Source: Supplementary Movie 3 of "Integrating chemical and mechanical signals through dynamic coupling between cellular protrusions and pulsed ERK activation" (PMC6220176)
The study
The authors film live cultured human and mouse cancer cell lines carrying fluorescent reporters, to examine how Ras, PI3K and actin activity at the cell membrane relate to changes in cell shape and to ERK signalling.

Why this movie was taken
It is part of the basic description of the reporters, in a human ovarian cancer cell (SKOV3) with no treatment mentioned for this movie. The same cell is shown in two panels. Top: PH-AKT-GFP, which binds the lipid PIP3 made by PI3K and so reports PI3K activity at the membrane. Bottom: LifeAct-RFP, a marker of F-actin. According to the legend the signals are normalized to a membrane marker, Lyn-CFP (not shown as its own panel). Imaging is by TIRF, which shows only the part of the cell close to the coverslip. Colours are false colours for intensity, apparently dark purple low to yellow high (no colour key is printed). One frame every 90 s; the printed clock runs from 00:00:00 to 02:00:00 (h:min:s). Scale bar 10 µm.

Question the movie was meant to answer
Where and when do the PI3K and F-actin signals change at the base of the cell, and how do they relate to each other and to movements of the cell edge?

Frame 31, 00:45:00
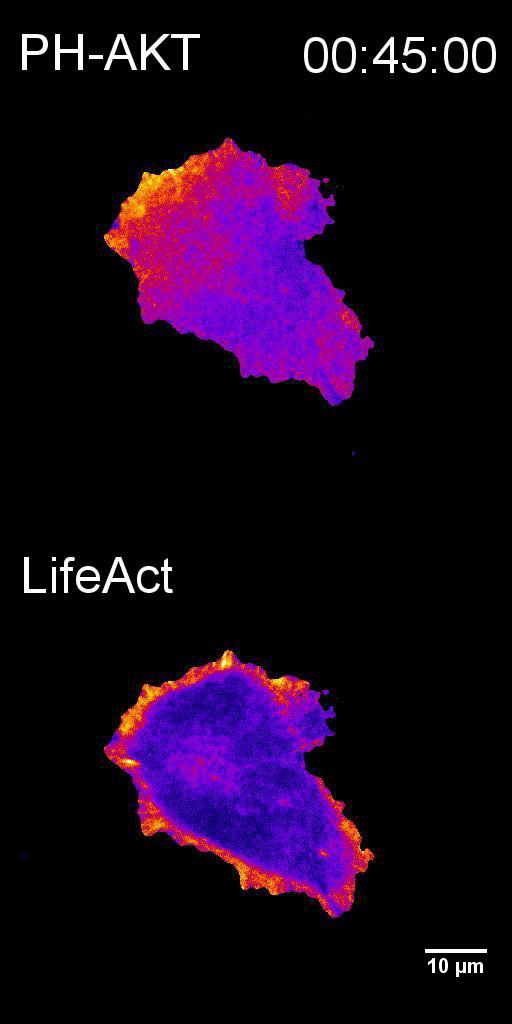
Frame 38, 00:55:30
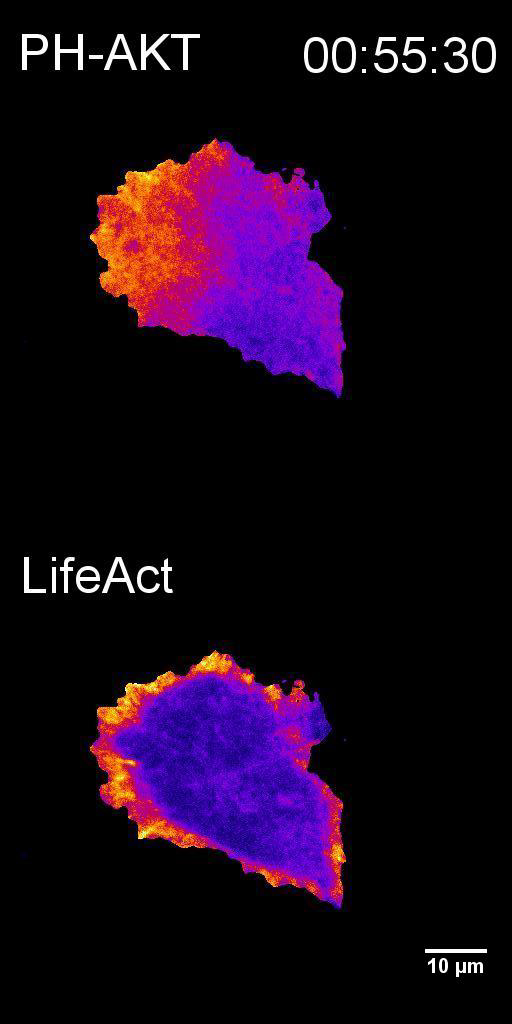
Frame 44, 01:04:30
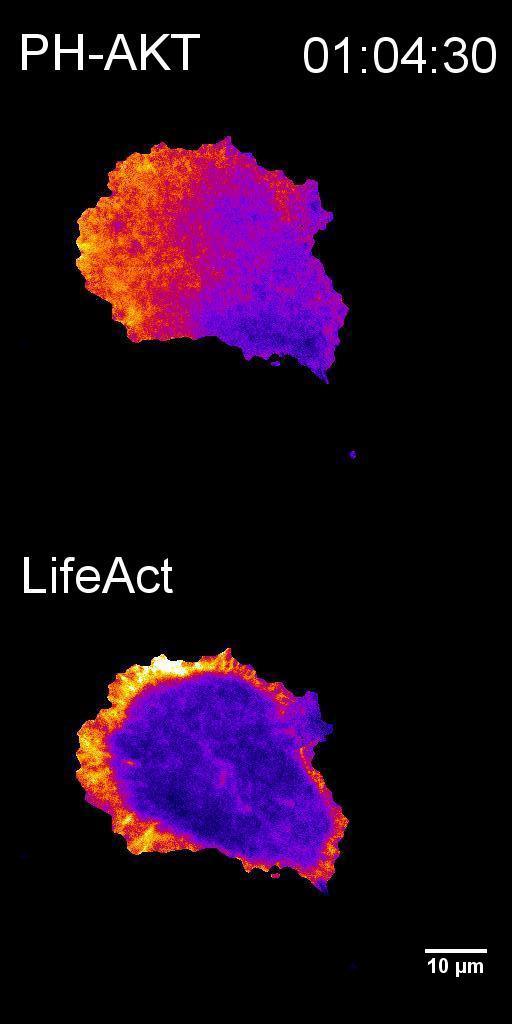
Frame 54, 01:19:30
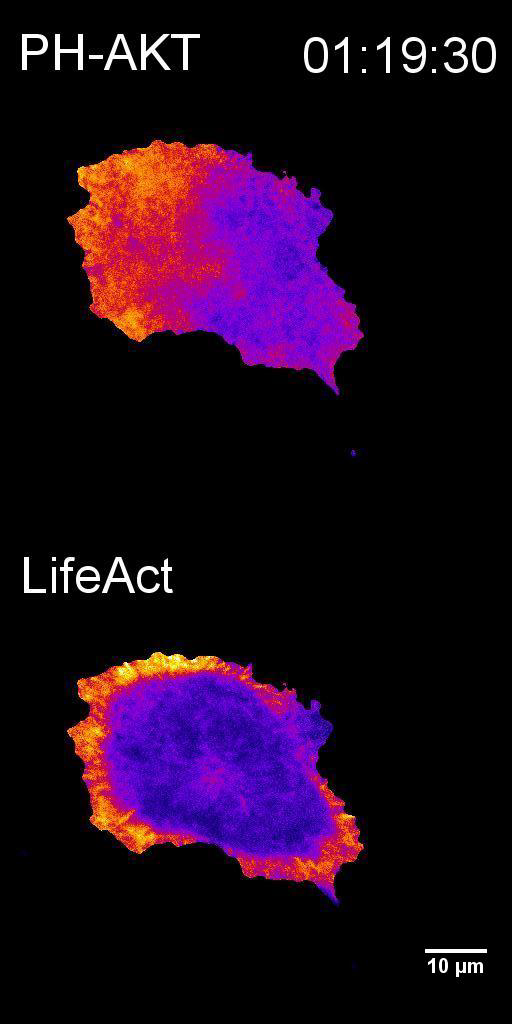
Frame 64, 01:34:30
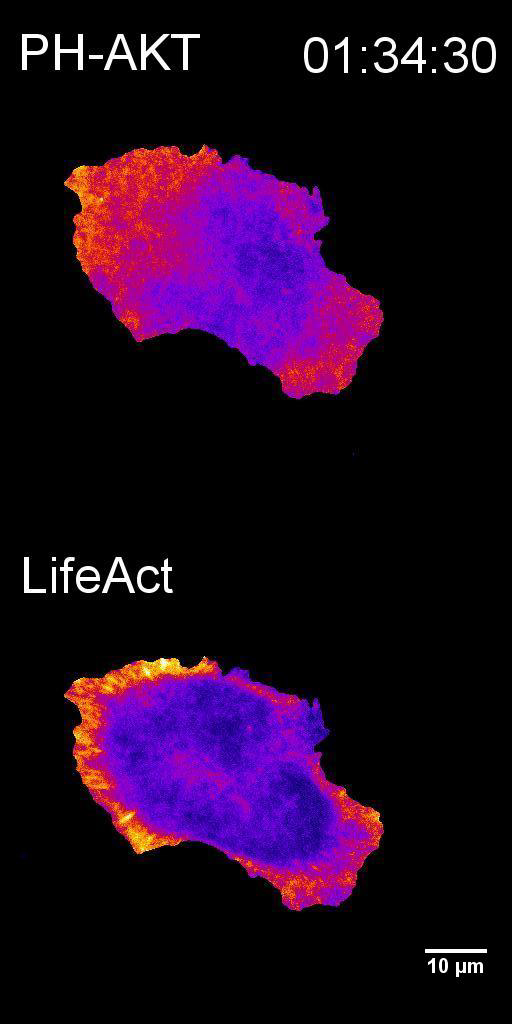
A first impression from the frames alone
The two ends work like a seesaw: one end retracts in the same minutes that the other expands, and the far-corner collapse may begin before PIP3 spreads at the front. Seen: the far corner starts to collapse at about 46 min, and PH-AKT spreads across the opposite front mainly between 48 and 51 min as that front broadens. The tail recoils at about 61-64 min while the front adds area faster. When the far corner refills at about 87-94 min, the lower part of the old front draws back. The last far-corner recoil (117-120 min) comes with the strongest front PH-AKT. Established: membrane tension can couple distant parts of a cell, and high tension can restrain protrusion elsewhere. Inference: releasing adhesion or membrane at one end may free the other to expand and raise PI3K activity there, so mechanics would pace the polarity switch alongside reporter or activator competition.

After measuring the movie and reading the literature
One cell's ends alternate; retraction-first not supported
In one crawling cancer cell two opposite ends took turns growing and shrinking, and at all three turns the PI3K signal in the far end changed a few minutes before that end reversed, which does not support retraction as the trigger, though the cause was not tested.

What cannot be settled comes first: this is one cell with three reversals, there is no tension reporter and no cut tail, so the cause of the alternation is untested.

The alternation itself is in the pixels. The far corner of this SKOV3 cell rises to 238 µm² at 43 min, falls to 131 at 66, rises to 287 at 100 and ends at 142, while the opposite front grows in both shrinking phases and stalls during most of the regrowth. Rates of area change correlate at -0.62 over the whole movie and about -0.7 in frames 31-73, for 12 of 12 ways of drawing the ends. Three half-cycles are too few: phase-randomised series give p of 0.07-0.20, and frames 1-30 show nothing.

PH-AKT is exchanged between the ends more tightly (rates -0.83, p 0.001 in frames 31-73; -0.46, p 0.02 overall), though not early on, and more weakly in fixed interior regions (p about 0.1).

If far-corner release freed the front, retraction should come first. Instead far-corner PH-AKT turns 3-7 min before far-corner area at 3 of 3 reversals, and front PH-AKT turns before it at 2 of 3. The exception is the first reversal, where the front lags by about a minute, less than one frame, and the fast collapse at 46-48 min overlaps the PH-AKT spread. The reader's order thus survives for that event only. Pooled over the series, front PH-AKT is 4.5-10.5 min ahead for 12 of 12 region choices; the significance of that lag was not tested.

Is force needed? After latrunculin, in what the authors state is the same cell, PH-AKT increases still alternate between ends (-0.37) while Lyn and LifeAct do not (+0.44, +0.74). Before the drug, however, Lyn alternates too (-0.48), and these are frame differences. The test is suggestive only. A fixed reporter pool may add to the exchange, although the middle of the cell does not dim when the front brightens.

Elsewhere support is thin: three SKOV3 cells of Movie 8 give -0.41, -0.02 and -0.36; 17 cells average -0.13, and PH-AKT has no lead over the edge across them. Movie 2 lobes show no area seesaw.

Supplementary Fig. 1f shows six frames of this cell without plotting or discussing the exchange; Supplementary Fig. 3 reports actin-independent flashes. Seesawing protrusions and long-range front-back coupling are already published. What remains is the order of events in one cell: likely PIP3 before edge, an ordinary competition of fronts, at about 50%.

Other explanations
1. Retraction frees the front and raises PI3K there (first reader), about 15%. FOR: areas opposite; at 1 of 3 turns (about 42-48 min) the collapse coincides with or just precedes the front PH rise. AGAINST: front PH turns first at 2 of 3, far-corner PH first at 3 of 3. Untested: tension, tail severing.
2. Front-first mechanics, protrusion raises tension and the far end gives way, about 20%. FOR: most area-area lags put the front 3-4.5 min ahead (11 of 12, one +1.5); shown in other cells. AGAINST: far-corner PH already falls at the time front PH rises; PH alternation after latrunculin. No tension data here.
3. Reporter depletion or display scaling, about 15% as main cause of the PH exchange. FOR: whole-cell mean PH nearly constant; no lag between ends. AGAINST: middle (+0.22) and north-east arm (-0.04) do not fall as front PH rises; corner/middle ratio still correlates -0.67 with front. Total reporter cannot be measured in TIRF.
4. Chance overlap of slow trends: cannot be dismissed for areas (p 0.07-0.20).

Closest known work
Nearest opened: PMC12757058 (keyword passages), Sci Adv 2026: seesaw oscillations of actin activity between competing arms in HUVECs, and in simulations for macrophages; cites Ron et al., Nat Phys 2024. Same: alternating dominance of protrusions. Differs: patterned networks, actin, no PIP3.
PMC13279283 (keyword passages), Nat Cell Biol 2026: local opto-PI3K/Rac protrusion activates Rho at the far side through tension; Rho contraction activates Rac distally in a PI3K-dependent way. Same: coupling of ends, including the rear-to-front direction proposed by the first reader. Differs: optogenetics, HL-60, not spontaneous switching.
Abstract only: PMC4900667 (tension limits actin, neutrophils), PMC6863396 (rear tension and retraction), PMC5863766 (front- versus rear-driven start), PMC6432713 (Ras excitability and PIP3 symmetry).
Left as new: only the order of PIP3 and edge reversal at two ends of a spontaneously moving SKOV3 cell, in one cell with three turns.

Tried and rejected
Against my reading:
- First turn: front PH minimum (43 min) is not ahead of far-corner area maximum (42 min), a check.
- Both ends share a PH peak at 39 min.
- No PH or area seesaw in frames 1-30; area seesaw not significant.
- Fixed interior regions: PH exchange weaker, p 0.10-0.11, so it is partly carried by the moving margin.
- Twelve sectors: opposite sectors on average no more anticorrelated (-0.19 area) than those 150° apart (-0.20); strong only for the corner-front pair, e.g. 300° vs 180°, -0.80. Two sectors have weak PH-edge links (0.34, 0.19).
- Movie 8: no PH-edge lag over 17 cells; normalised PH exchange (-0.40) favours negatives by construction and is not counted.
- Movie 6 before latrunculin: Lyn alternates as well (-0.48).
- Movie 2: lobes partly merge, fixed threshold; top lobe did not shrink; no area seesaw.
Against the first reader: 12 of 12 region choices put front PH ahead; one of 12 area-area lags (+1.5 min) put the corner first.
Failed runs repeated: Movie 8 segmentation (24, then 34), Movie 6 (25, then 33).
Not run: significance of lags, matching of Movie 6 ends to Movie 3, measured edge motion after latrunculin; one tool call remained before the first submission.

